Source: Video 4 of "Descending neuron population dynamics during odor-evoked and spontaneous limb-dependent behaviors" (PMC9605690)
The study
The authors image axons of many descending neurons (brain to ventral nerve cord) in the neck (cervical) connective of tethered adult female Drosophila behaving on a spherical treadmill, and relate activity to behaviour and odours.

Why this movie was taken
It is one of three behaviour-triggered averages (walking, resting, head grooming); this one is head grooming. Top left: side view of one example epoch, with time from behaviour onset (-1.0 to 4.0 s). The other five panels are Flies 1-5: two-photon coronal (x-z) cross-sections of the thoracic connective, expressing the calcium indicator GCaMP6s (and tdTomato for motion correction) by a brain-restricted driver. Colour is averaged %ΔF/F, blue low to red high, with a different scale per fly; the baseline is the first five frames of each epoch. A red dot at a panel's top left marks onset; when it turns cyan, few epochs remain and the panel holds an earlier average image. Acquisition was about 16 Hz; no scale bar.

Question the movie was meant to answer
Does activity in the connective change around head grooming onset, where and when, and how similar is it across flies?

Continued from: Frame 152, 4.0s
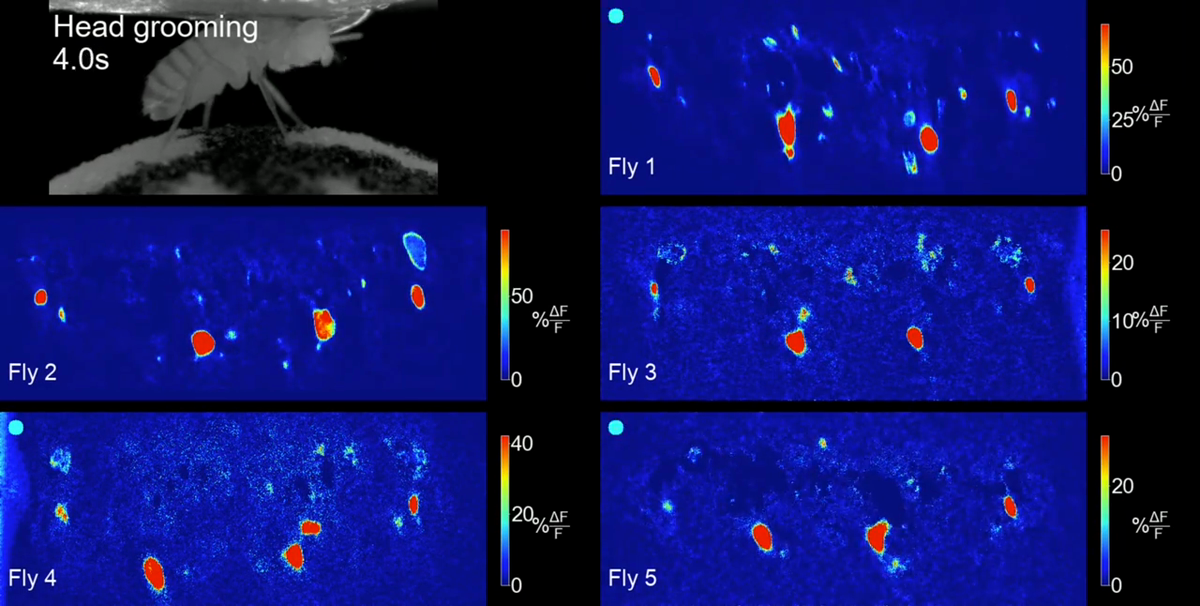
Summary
Descending axons carry brain signals, and some antennal touch signals, to the leg circuits of the ventral nerve cord. GCaMP6s reports their spike-driven calcium with delay and smoothing. At -1.0 s all five connectives were flat, as expected in the baseline. From about -0.9 s a few axons began to gain calcium, while the example fly's forelegs closed and parted as in foreleg rubbing. By -0.3 s a medial pair stood out in Flies 2 to 5, with a lopsided version in Fly 1, along with small lateral axons, while the forelegs hung lowered but not sweeping.

By 0.1 to 0.4 s its forelegs were before the head, and core calcium kept climbing, where not at its display limit, without an obvious step at onset. By 1.0 to 1.6 s most core axons had reached a plateau, and weaker axons joined with their own time courses. From 2.1 s the core largely persisted, while many secondary axons jumped up or down in shared steps as epochs left the averages. Sustained firing fits the core plateau best, but display limits hide further growth, and frozen maps in Fly 4 (from about 3.0 s), Fly 3 (about 3.7 s) and Fly 2 (the last few frames) add no late evidence.

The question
The movie answers this partly. Activity clearly changes around head grooming: comparing -1.0 s with -0.3 s and 1.0 s shows a sparse rise that precedes scored onset and continues through it. It is concentrated in two medial axons and small lateral axons, while most of the cross-section stays low. All five flies share this roughly paired layout, though lateral strength, timing and secondary axons differ. The study's walking average mainly drives other axons, with the medial pair weak in most flies but appreciable in Fly 4, so the pattern is largely, not wholly, tied to grooming. Because each fly has its own colour scale, equal colours do not mean equal amplitudes. The movie alone cannot separate a grooming command from sensory feedback. Another recording from the study labels a matching medial pair as putative DNx01, with one-sided activity during one-sided antennal contact, and DNx01 is a sensory descending type that responds to antennal touch (PMC12222017). Touch is therefore the better-supported reading for the medial pair; the lateral axons remain unassigned. Secondary changes after about 2.1 s are insecure as epochs run out.

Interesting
1. Core calcium rises several tenths of a second before onset, from the first maps that can depart from baseline, so its true start may be earlier. Touch or grooming before the scored onset is a likely cause, since the example fly already appears to rub its forelegs; a preparatory command is possible. I am confident of the lead, but not its cause. Aligning single trials to first foreleg movement and first antennal touch, then fixing the antennae or activating the identified axons, would separate these.

2. Fly 2's dorsolateral cluster and a weaker dorsal signal opposite it rise smoothly together from about onset to 1.6 s, probably as late-recruited partners. The later losses and return come in steps shared with unrelated axons, so they mostly reflect epochs leaving the average, not intermittent firing. Confidence is moderate for the late recruitment and low for anything after 2.1 s. Single-epoch traces with epoch counts would test it.

3. Left and right partners can differ in timing: Fly 1's weaker medial axon lags, then reaches displayed symmetry by 1.6 s. Unilateral contact early in grooming could cause this, as one-sided contact does elsewhere in the study; unequal labelling or focus could too. Confidence is moderate. Unsaturated traces, tdTomato controls and controlled deflection of one antenna would help.

